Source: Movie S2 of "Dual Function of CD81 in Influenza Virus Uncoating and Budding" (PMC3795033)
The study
The authors deplete or label CD81, a tetraspanin membrane protein, in A549 human lung carcinoma cells and examine individual steps of influenza A infection, from entry to release of new virus.

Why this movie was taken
It is one of two example movies from live single-virus tracking. A living A549 cell expresses CD81-mEmerald (green), which labels plasma and endosomal membranes; no siRNA treatment is mentioned. Influenza X-31 particles (red) carry the lipophilic dye DiD at a self-quenching concentration, so a particle's signal should rise if its envelope merges with a cell membrane and the dye spreads. Virus was added on the microscope at 37°C. The white circle marks the tracked particle. Single-panel confocal imaging, one image every 0.5 s, played about seven times faster than acquired. No clock or scale bar is visible in the two frames supplied; the file appears to contain repeated frames.

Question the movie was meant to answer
How does the circled particle move and change in brightness over time, and where is it relative to the CD81-mEmerald signal?

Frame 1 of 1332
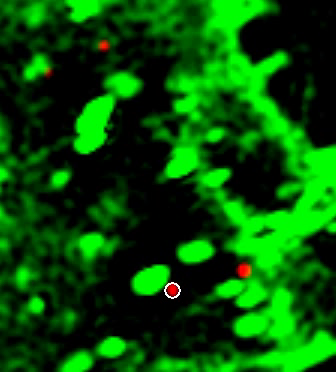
An influenza particle is at an early, unfused stage on or in a living A549 cell, and the experiment asks which membranes it meets before its envelope merges with one. From other work, influenza haemagglutinin binds sialic acid on the cell surface, the virus is endocytosed, and motors carry the vesicle inward along the cytoskeleton as it matures and acidifies. Low pH then refolds haemagglutinin, which drives the viral envelope into the endosomal membrane so that the genome can escape. DiD reports the lipid-mixing step: crowded dye is quenched, and brightens when it dilutes into the target membrane.

CD81-mEmerald outlines a dense, branched network with finger-like projections bordering an empty area, probably plasma membrane at the cell edge. The separate CD81-rich bodies further in are probably endosomes, or clusters of them, since the saturated signal hides their internal structure. The circled virus lies against the edge of one such body without clearly overlapping it, so it has not evidently entered a CD81-positive compartment. Its DiD signal is compact, consistent with an intact envelope, though one frame gives only a baseline. Three other particles are visible, two of them close to CD81-bearing membrane. A single optical plane cannot show whether the circled virus is still at the surface or already in a CD81-poor vesicle.

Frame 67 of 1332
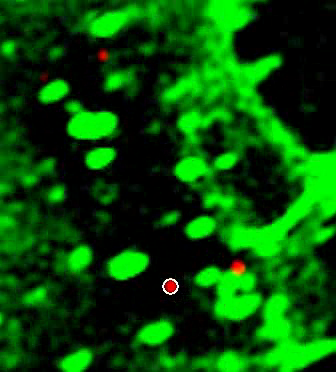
The circled virus stays almost stationary while the CD81-bearing endosomes around it keep moving, so it is probably still held at the cell surface or in a tethered, CD81-poor vesicle. The body it bordered drifts away and leaves it behind, so that earlier contact was probably just proximity. Its slow shift of less than its own width looks more like confinement than motor-driven transport. DiD stays compact without a sustained rise, giving no sign of lipid mixing.

The endosomes behave like a mobile population, probably carried by cytoskeletal motors: they change shape, and one large lobed body resolves into separate ovals, suggesting clustering or division. A fainter virus overlaps a CD81-positive body for several frames, then lies outside it as that body moves off. Another, near the cell edge, comes to overlap a shifting endosome cluster. Such overlap in one plane therefore need not mean a virus is inside the compartment.

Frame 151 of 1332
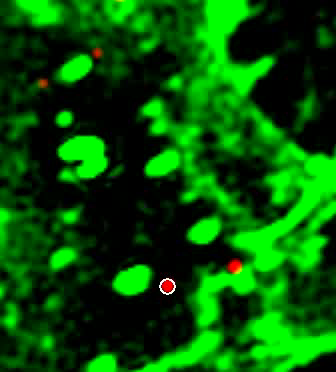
The circled influenza particle is still confined and unfused. It shifts by less than its own width while CD81-bearing endosomes move around it, and its compact DiD spot shows no clear, lasting brightening. A large endosome now lies close by with a gap between them, so entry into a CD81-positive compartment is still not evident.

The fainter virus nearest the top shows why even prolonged overlap is weak evidence of uptake. A CD81-rich body comes alongside and overlaps it on and off from about frame 97, then covers it completely from about 133 to 142. By 145 the virus is outside again, having moved by less than its own width. The endosome may have docked against it, or lain above or below it, but did not keep it. The bright virus near the cell edge also holds its place as the CD81 membrane beside it is remodelled, as if anchored to something other than that membrane.

Deeper in the cell, a large endosome and a smaller oval approach and remain joined in outline. This could be docking or early fusion, but saturated signal could also hide a boundary between them.

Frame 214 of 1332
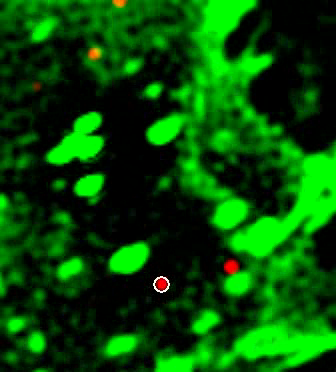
The circled influenza particle remains unfused and confined: its DiD spot stays compact without brightening, and a gap separates it from the large endosome nearby. Its small shift is shared in direction by other viruses, so part of it may be drift of the whole cell rather than motor transport.

The endosomes, by contrast, keep exchanging contacts. The pair that looked joined earlier separates, so that contact was docking or overlap rather than completed fusion. A small round endosome then travels to the larger member and blends into its outline, and another oval comes to touch it. Nearer the cell edge, neighbouring bodies form an irregular mass that rounds up into one oval, as in homotypic fusion, although overlapping or leaving the plane could look similar.

The upper faint virus increasingly coincides with weak CD81 signal, possibly association with a CD81-bearing membrane. The bright edge virus loses its overlap and now sits beside a CD81-rich oval.

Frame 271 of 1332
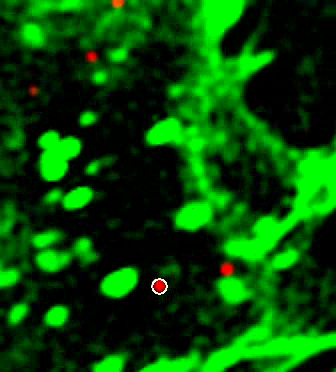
The circled influenza particle remains confined and unfused, with compact DiD and no lasting brightening, while the large endosome beside it appears to sort membrane. That endosome draws to a point facing away from the cell interior, then extends a CD81-bearing tubule that lengthens and narrows behind a bulbous tip. By the end the endosome is rounded and tubule-free. Fission of a carrier or retraction would both explain this; in other cells, cytoskeletal motors and sorting coats pull out such tubules to recycle membrane. A faint CD81 patch now near the circled virus might be a released carrier, but does not overlap it.

An oval endosome resting against the cell-edge membrane moves inward by about half its length late in the interval, a burst suggesting motor transport. The deeper cluster merges in outline, then resolves into three lobes, favouring docking over completed fusion.

The upper virus loses its CD81 overlap, weakening the association suggested earlier. The edge virus briefly overlaps the neighbouring oval, then separates.

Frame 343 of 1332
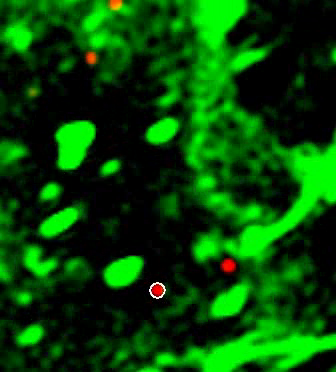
The circled influenza particle still shows no entry or fusion, even after its first clear contact with a CD81-rich endosome since the opening. The large endosome first tapers into a short process reaching past the virus at about frame 304, rounds up again, and moves toward it until its edge touches and barely overlaps the virus at 316; it then backs off. The virus is not carried along, and its DiD stays compact without lasting brightening, so the contact led to neither visible capture nor lipid mixing.

The endosomes seem to shuttle rather than travel steadily. The oval near the cell edge moves away, returns and moves out again, ending dimmer and irregular; opposing motors or tethers probably explain the reversals, and tilting out of plane the dimming. Deeper in, the three-lobed cluster smooths into a two-lobed mass, consistent with partial fusion or tighter packing. A smaller oval docks against it, then the two part late and quickly, without fusing.

The edge virus holds its place while the neighbouring endosome stretches, rounds into an oval and leaves. The faintest virus finally coincides with weak CD81, but too briefly to show uptake.

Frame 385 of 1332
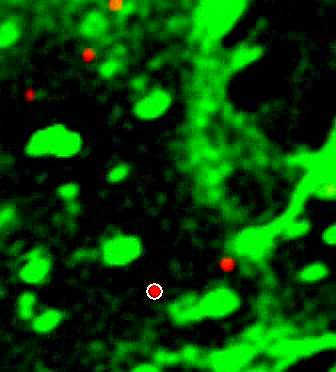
The circled influenza particle remains confined and unfused while CD81-bearing endosomes rearrange on both sides of it. The large endosome beside it moves off, widening their gap. On the opposite side, an endosome near the edge virus passes across that virus, briefly overlapping it, then joins the neighbouring oval. The joined body stretches and ends with a dimmer lobe pointing toward the circled virus, still short of contact. The edge virus stays behind, so this overlap was not stable capture. Docking followed by partial fusion would explain the joined shape, though the lobe still looks distinct.

Deeper in, the two-lobed mass rounds up, then spreads sideways without separating. This favours one deformable compartment or a tightly tethered cluster, perhaps pulled by motors. Another oval travels into a group of smaller bodies and blends with part of it.

The faintest virus's CD81 overlap comes and goes, weakening any case for uptake. A weak DiD spot appears over the peripheral membrane, possibly a newly arrived virus or one entering focus.

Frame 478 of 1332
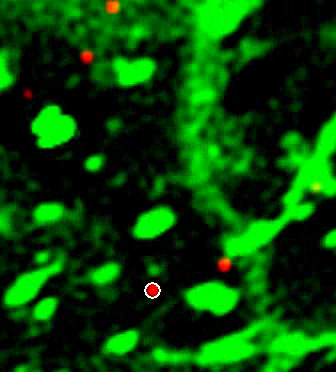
The circled influenza particle remains confined and unfused. Its DiD stays compact, with no rise beyond flicker, and its small shift resembles that of the other older viruses, suggesting shared drift. The large endosome pulls further away, slowly at first and then in a late burst toward the cell edge, probably motor-driven. A faint CD81 spot now sits near the virus without touching it.

The joined body opposite rounds up, splits into two lobes, then becomes compact and two-lobed again, which favours repeated docking over the partial fusion I suggested. Deeper in, the lobed mass deforms without separating, and another endosome stretches into a tapered, CD81-bearing extension, as if motors were pulling membrane from it.

The weak DiD spot over the peripheral membrane moves inward with that membrane, further than the other viruses and without losing overlap. It is therefore probably a virus attached to it, though overlap cannot show internalisation. The edge virus, by contrast, holds its place while the membrane tip beside it overlaps it intermittently.

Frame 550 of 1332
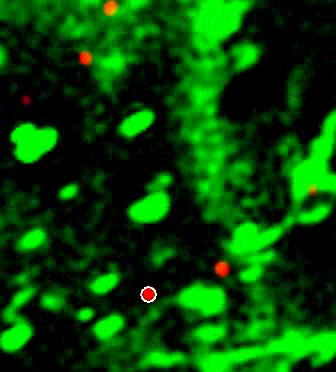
The circled influenza particle remains confined and unfused: its DiD stays compact without brightening, and its small displacement matches that of the other viruses, again suggesting shared drift. The CD81-bearing body opposite stretches toward it, recoils and reaches out again before shortening, without overlapping it. Probably opposing motors or tethers pull on this compartment while the virus is held by something else.

Deeper in, the lobed mass becomes a smooth oval; a separate round endosome then appears beside a two-lobed body, and by the end a single three-lobed mass is back. I earlier favoured one deformable compartment or a tight cluster; this now favours separate endosomes that dock and part, though the round one may have entered from another plane. The faintest virus brightens as the round endosome lies nearby, then dims again, so a focus change is likelier than lipid mixing.

The edge virus again only transiently overlaps CD81, while the membrane tip beside it broadens into lobes. The peripheral spot keeps its overlap.

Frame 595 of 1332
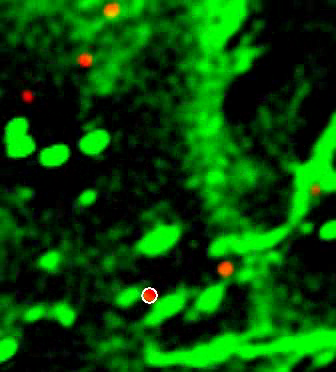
The circled influenza particle is again contacted by a CD81-bearing endosome, more persistently than in the brief touch seen earlier, but still shows no fusion. An endosome travels from deeper in the cell to the virus's edge by about frame 577 and slightly overlaps it, then ends smaller, having shrunk back, changed shape or partly left the plane. The approach resembles motor-driven transport; because the virus hardly moves, the endosome came to it rather than carrying it. DiD stays compact without brightening, so edge overlap shows neither uptake nor lipid mixing.

On the virus's other side, the joined body splits into two ovals, rejoins and parts again, further supporting reversible docking. One oval stretches until its tip lies beside the virus. The large endosome that had moved away returns, though a gap remains.

Deeper in, an oval separates from the three-lobed mass as another endosome approaches. The faintest virus brightens late while remaining compact and clear of CD81; its earlier fluctuation makes refocusing likelier than dequenching.

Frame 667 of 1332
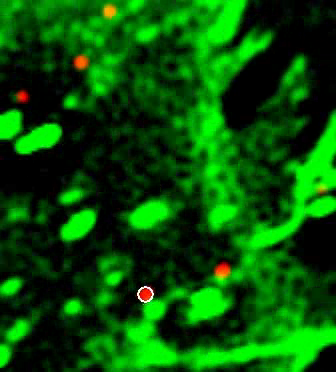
The circled influenza particle now has its most extensive CD81 contact so far, but neither capture nor fusion follows. Endosomes on both sides reach it and CD81 signal overlaps the virus; the body next to the cell edge then rounds up and overlaps it further before the virus is clear again. That body later narrows to a stalk, then a small round compartment at the virus's edge, linked in outline to the CD81 membrane below. This suggests a tethered, motor-pulled compartment pressing against or passing over the virus. DiD stays compact without lasting brightening, and the slight shift matches that of other viruses.

Deeper in, an oval endosome runs several of its own lengths toward the circled virus's region, then backs up slightly, resembling motor transport with a reversal. The cluster it left joins and parts again.

Near the edge virus, the rounded tip of the peripheral membrane constricts and ends as a separate oval, either by fission or by undocking of an endosome. The two ovals nearby rejoin, probably by docking again.

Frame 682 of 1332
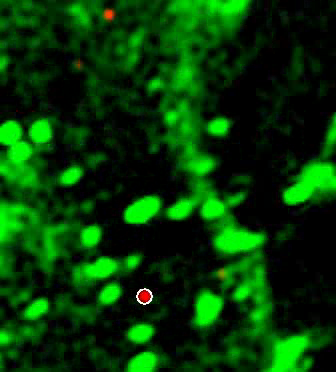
The circled influenza particle now appears to sit at a different height from its neighbours. It stays compact and bright while the other viruses dim sharply or vanish along with the finger-like projections and much of the peripheral CD81 membrane. So many structures fading together within a few frames suggests a focus shift, possibly upward from the thin cell margin, rather than membrane loss or bleaching. The dimmed viruses were therefore probably near that peripheral membrane. The circled one could be in a CD81-poor vesicle deeper in the cell or on the upper surface, so I would weaken my surface-tether reading. DiD gives no sign of fusion.

Before the shift, weak CD81 patches near it gather into one bright endosome, which elongates and extends a process; a small oval then lies beyond its tip, as fission or a plane change would produce. A larger oval shuttles toward another endosome and partway back, without merging. The stalked compartment touching the virus is gone afterwards, but the new plane makes detachment unprovable.

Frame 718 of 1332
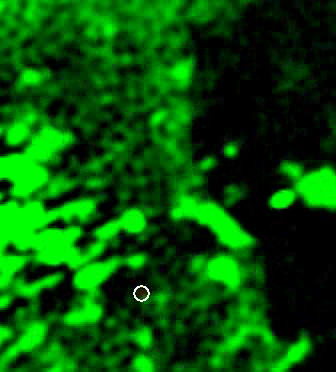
The circled influenza particle shows no sign of fusion before the field changes abruptly, and the way signals fade supports its lying at a different height from the edge virus. It barely moves, stays compact and bright, and remains clear of CD81. Meanwhile the edge virus and one upper virus flicker together: both regain roughly half their earlier signal at frames 688–691, when the CD81 membrane at the cell margin also partly returns, then dim again. That is what a wavering focal plane would do to structures at the thin margin. By 715 those two are gone while the circled virus is still bright; by 718 its DiD almost vanishes too, while the CD81 pattern is replaced by elongated, partly aligned patches deeper in the cell. Lipid mixing should brighten DiD, so a further focus shift is most likely. The patches may be folds or ruffles of surface membrane.

Before that, a large endosome briefly overlaps the edge virus, then shrinks or leaves the plane without taking it. Near the circled virus, a small oval docks against a larger endosome and parts; a round endosome then travels to the same partner and stays in contact, with a faint process on its far side. Docking is therefore still reversible.

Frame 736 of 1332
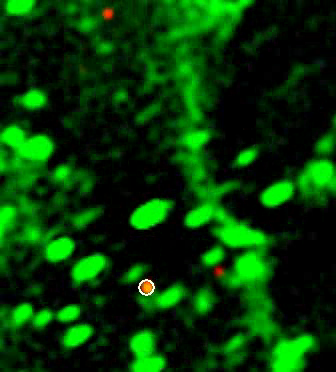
The circled influenza particle has not fused. Its DiD returns from near darkness to a bright, compact spot, mostly between frames 724 and 727, as discrete endosomes replace the elongated CD81 patches. The virus nearest the top reappears with it, so refocusing rather than lipid mixing explains the rise. The edge virus recovers only to about a fifth of its earlier signal and one upper virus stays almost invisible, which again suggests that the circled virus lies at another height than those margin particles. The vanished patches were probably membrane further from that plane.

With the endosomes back in view, an oval from the cell-edge side travels toward the circled virus over several steps, slows and stops beside it. Motor transport followed by tethering could produce this. The virus shifts by no more than about half its width, and a smaller oval lies on its other side. By the end, CD81 signal coincides with the virus itself, perhaps a thin membrane passing over it or early association, but one moment of overlap cannot show uptake.

The edge virus likewise overlaps a small endosome briefly, then lies outside it, so it was not captured.

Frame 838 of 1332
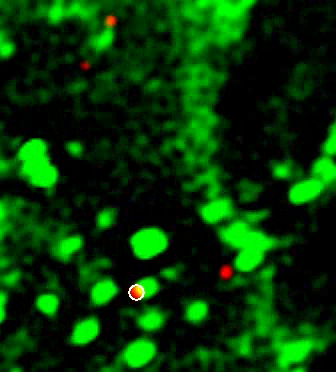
The circled influenza particle becomes mobile independently of its neighbours, though it still shows no fusion. CD81 coincides with it until about frame 754 and is clear by 757, just as it begins to move, so that association did not hold. The virus shifts by roughly its own width by 778, moves back past its start by more than two widths by 805, and then returns about halfway, while the edge virus hardly moves. Whole-cell drift cannot explain this. The neighbouring large endosome shifts in the same directions, so local cytoskeletal pulling or flow may move both; a virus inside a motor-driven, CD81-poor vesicle is another possibility. My reading of steady confinement no longer holds.

The excursion brings the virus against a pair of ovals moving the opposite way; after separating, one oval overlaps its edge repeatedly from about 811 to the end. DiD stays compact without a sustained rise, so this remains contact without demonstrated uptake.

A small endosome joins the large one at about 751 and stretches with it like a process, then parts as a separate body at 802 and moves inward while the large one rounds up. This could be docking and release, or scission of a drawn-out lobe. Deeper in, two endosomes join in outline, then part, again favouring reversible docking.

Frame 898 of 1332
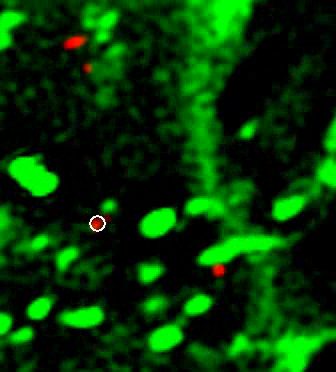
The circled influenza particle switches from local wandering to rapid transport, which now makes a motor-driven carrier the best reading and weakens a fixed surface tether. Between frames 838 and 847 it runs more than five of its own widths to the large endosome, while the edge virus barely moves. The CD81-positive oval that had been touching it travels alongside at 841 and joins the large endosome's outline at 844, so virus and oval moved together.

From 844 to 862 the virus lies wholly or almost wholly within the outline of that large CD81-positive endosome, passing from its far side to its inner rim. This is its longest full coincidence with CD81 so far. It then leaves inward by 865, alone, without visible CD81, and slows beside a small CD81 body. Its DiD is no broader than before, so even this close stay gave no lipid mixing; docking, passage above or below, or brief residence are all possible. Bidirectional, stop-and-go motion is typical of endosomes carried by dynein and kinesin (PMC9845747).

DiD stays compact, then dims by the end with a faint spot alongside. Dimming opposes dequenching; because the edge virus stays bright, the circled particle may be moving out of plane. The uppermost virus, after overlapping CD81, also shifts inward late and looks stretched, probably by fast motion.

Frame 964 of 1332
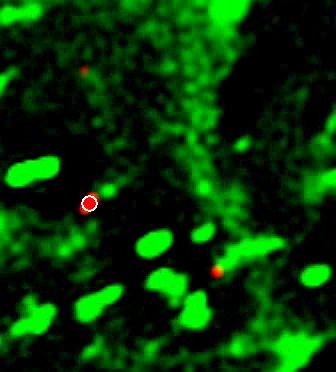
The circled influenza particle remains unfused while its carrier shuttles back and forth. Its DiD stays dim through frame 916 and recovers abruptly by 919, to the level it had before dimming. The edge virus stays steady, so this is probably the particle itself returning to the focal plane rather than a field-wide shift or dequenching. Its DiD then extends beyond the circle briefly at about 940, 952 and 961–964, but is compact again in between. These moments come during fast motion, and the elongation at the end lies along the direction of travel, so motion blur explains them better than dye spreading, which should persist.

A small CD81 body touches or overlaps the virus between 910 and 934, as DiD recovers, but the two part by 937. CD81 near the virus at the end lies to one side and does not surround it, so nothing yet shows fusion inside a CD81-positive endosome. The virus moves inward by 953, then back toward the cell edge by more than its width, as opposing motors could produce.

Nearby, two endosomes join, then part, again favouring reversible docking.

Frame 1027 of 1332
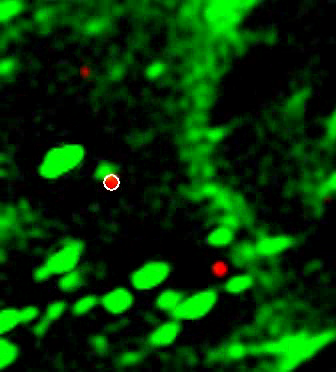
The circled influenza particle continues its shuttling on what is probably a motor-driven carrier, still without fusion. Between frames 964 and 973 it runs about three of its own widths toward the cell edge, then nearly stops until about 1000. Its DiD is round and compact by 970 and stays so, as expected if the stretched shape during its runs was motion blur.

Between 1000 and 1003 the particle reverses inward by nearly two widths in a single jump and lands on a small CD81 body that had hardly moved, so the virus came to the endosome. CD81 overlaps it strongly at 1003–1009, and the two remain touching or slightly overlapping through 1027, with the virus nearly still. This suggests docking or tethering, but the CD81 comes to lie mostly to one side and DiD does not brighten, so neither entry nor lipid mixing is shown.

Deeper in, endosomes join into a lobed mass by 1006, then regroup with a neighbour and separate, continuing reversible docking. The edge virus loses its CD81 overlap and stays put.

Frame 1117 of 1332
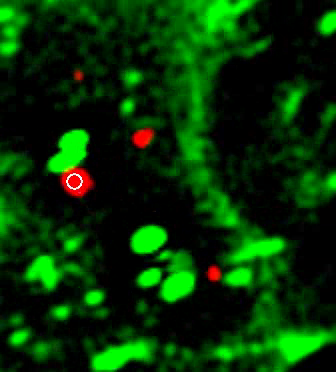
The circled influenza particle now shows a sharp onset of dye dequenching, the clearest sign of lipid mixing so far. Its DiD is compact at frame 1039, spills beyond the circle at 1042 and 1045, and keeps the wider halo from then on. The virus is almost still and the edge virus is unchanged, so neither motion blur nor refocusing explains it. The small CD81 body fades from its side by about 1033, and the halo carries essentially no CD81, so any fusion took place in a CD81-poor compartment, probably the carrier it had travelled in. In other work, DiD dequenching reports lipid mixing but cannot tell hemifusion from a full fusion pore (PMC3974867).

At 1081 a second DiD spot appears touching the circled one, touches the tip of the large endosome, then heads toward the cell edge by 1093. Another small one appears beside the circled spot at 1099 and shifts around it until 1111. Their appearance at its side suggests dye-bearing membrane leaving the carrier, though viruses entering the plane are possible. Between 1114 and 1117 the circled particle runs nearly two circle widths to the large endosome and slightly overlaps it. Its DiD area jumps, but the neighbouring spot is no longer separate and may have added its signal.

Deeper in, endosomes form a chain, then part; one travels toward the virus and backs off.

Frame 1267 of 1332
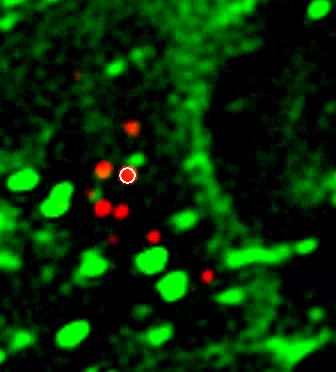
The circled particle's DiD now appears to disperse into several carriers, as expected if fused viral dye is being sorted through endosomal membrane. Until about frame 1129 the particle lies against the large endosome and partly overlaps it, but by 1132 it has left and that endosome keeps no clear DiD. The contact was therefore probably docking, and the dye did not visibly spread into the endosome. The spot stays wider than the circle through 1252 while the edge virus shows no such growth, and its halo carries almost no CD81 except in brief contacts, favouring lipid mixing in a CD81-poor compartment.

Between 1162 and 1165 the particle jumps about two circle widths away from the large endosome and meets a small CD81 body, which overlaps its side and then parts. A small DiD bud shows at its edge at 1168 and a separate spot lies beyond it by 1180. From 1228 the spot becomes lobed, at 1237 a thin DiD thread reaches out from it, and by 1249–1252 it has broken into a chain of compact spots. By 1267 several lie apart, some coinciding with CD81, while the circled spot has shrunk and shifted toward the cell edge. This looks like tubulation and fission of one dye-bearing compartment; arriving viruses could add to the number, and which spot is the original is uncertain.

The large endosome parts into two ovals, rejoins and parts again. Those near the edge virus merge in outline, then part, again favouring docking.

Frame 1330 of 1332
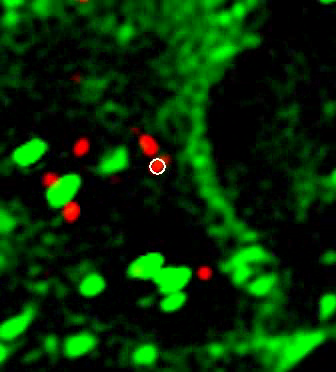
DiD-bearing carriers keep splitting, meeting and travelling separately, while the circled one ends near the cell edge as a compact spot. By frame 1288 it is briefly stretched, with other DiD spots nearby. By about 1303 it has run more than two of its own widths to near the peripheral membrane, where a weak CD81 patch overlaps it for a few frames. At 1309 the circle sits further back, but a DiD spot remains where it had been, so this apparent retreat may be a switch between neighbouring carriers rather than a reversal. The circled spot then lingers with others beside it, and no large CD81-positive endosome surrounds it.

Deeper in, other carriers string out and regroup. One touches a large endosome from 1285 and then appears to part, and by the end two flank another endosome, one slightly overlapping it. A DiD spot beside the large endosome near the edge virus coincides with it from about 1273 to 1299, and a weak trace remains at the end, possibly uptake or fusion.

The multiplying DiD fits fused dye being sorted among endosomes, since the spots arose from or beside one broadened compartment, though some could be separate viruses. The earlier lasting broadening still favours lipid mixing in a CD81-poor compartment, without proving it.

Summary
Influenza enters by binding the cell surface, being endocytosed and moving in vesicles that acidify until haemagglutinin fuses viral and endosomal membranes. That sequence is known from other work; this movie shows its movement and probably its lipid-mixing step. Each image seems to fill about two file frames, so one frame is roughly 0.25 s and the whole movie about five and a half minutes.

From frame 1 to about 754 the circled virus stayed nearly confined apart from shared drift, with compact DiD, while CD81-bearing endosomes shuttled, docked and parted around it. Contacts around 316, 574–667 and 736–754 led to no lasting association. Focus shifted at 679–682 and again at 715–727; the circled virus kept its signal when the edge virus lost most of its own, so the two probably lay at different heights. The virus wandered independently from about 757, then at 838–847 ran more than five of its own widths in about 2 s to a large CD81-positive endosome. It lay within that endosome's outline until 862, left alone, and paused and reversed repeatedly, probably in a motor-driven, CD81-poor vesicle. At 1039–1045, while almost still, its DiD broadened abruptly and stayed broad, as lipid mixing predicts. From 1081, and especially at 1228–1267, DiD spots budded from or appeared beside it and dispersed.

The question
Movement is clear: confinement (1–754), wandering (757–838), a fast run (838–847) and an inward move away from the large endosome (862–883), then bidirectional travel with pauses. After about 1250 the circled spot is one of several, so its track, including the apparent reversal at 1306–1309, is uncertain.

Brightness was roughly steady until about 890, apart from the focus changes, dimmed until 916 and recovered by 919, probably by leaving and re-entering the plane. Brief enlargements at 940–967 came with fast motion and did not last. The rise at 1039–1045 lasted, with the edge virus unchanged, and is the best evidence for fusion. Display saturation means the increase shows as width rather than intensity, and DiD cannot separate hemifusion from full fusion (PMC3974867).

The virus mostly lay outside CD81 signal. It coincided fully with CD81 only at about 622–625 and 844–862, and strongly at 1003–1009 and 1123–1126; none of these persisted. A small CD81 body touched it until about 1030 and was gone when DiD broadened, and the broadened halo carried almost no CD81. In the companion Movie S1, by contrast, the expanded DiD overlaps CD81 signal. Fusion here therefore probably occurred in a CD81-poor compartment.

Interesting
First, CD81-bearing endosomes repeatedly joined in outline and parted (for example 157, 532–595, 751–802, 1213–1261). This suggests reversible tethering more often than completed fusion. I am fairly confident they separate, less so that their membranes touched. Unsaturated, fast volumetric imaging with a transferable luminal dye would distinguish docking from content mixing.

Second, after DiD broadened, the dye-bearing compartment put out buds and a thread and broke into a chain of spots by 1252. This may be endosomal sorting of viral lipid. I am fairly confident of the break-up, less so that every spot came from one virus. A large endosome also extended a bulb-tipped CD81 tubule that was gone by 265. Co-imaging retromer or sorting-nexin markers with a second, non-transferable viral label would test whether such tubules carry the dye and how many viruses are present.

Third, the edge virus stayed almost in place while the circled virus became mobile, although CD81 membrane repeatedly overlapped it. It may remain surface-bound or be held in a tethered vesicle. I am confident of the contrast, not its cause. An acid-quenchable or pH-sensitive surface label on the virus would show whether it was internalised, and clathrin and Rab5 markers could show whether mobility follows uptake.

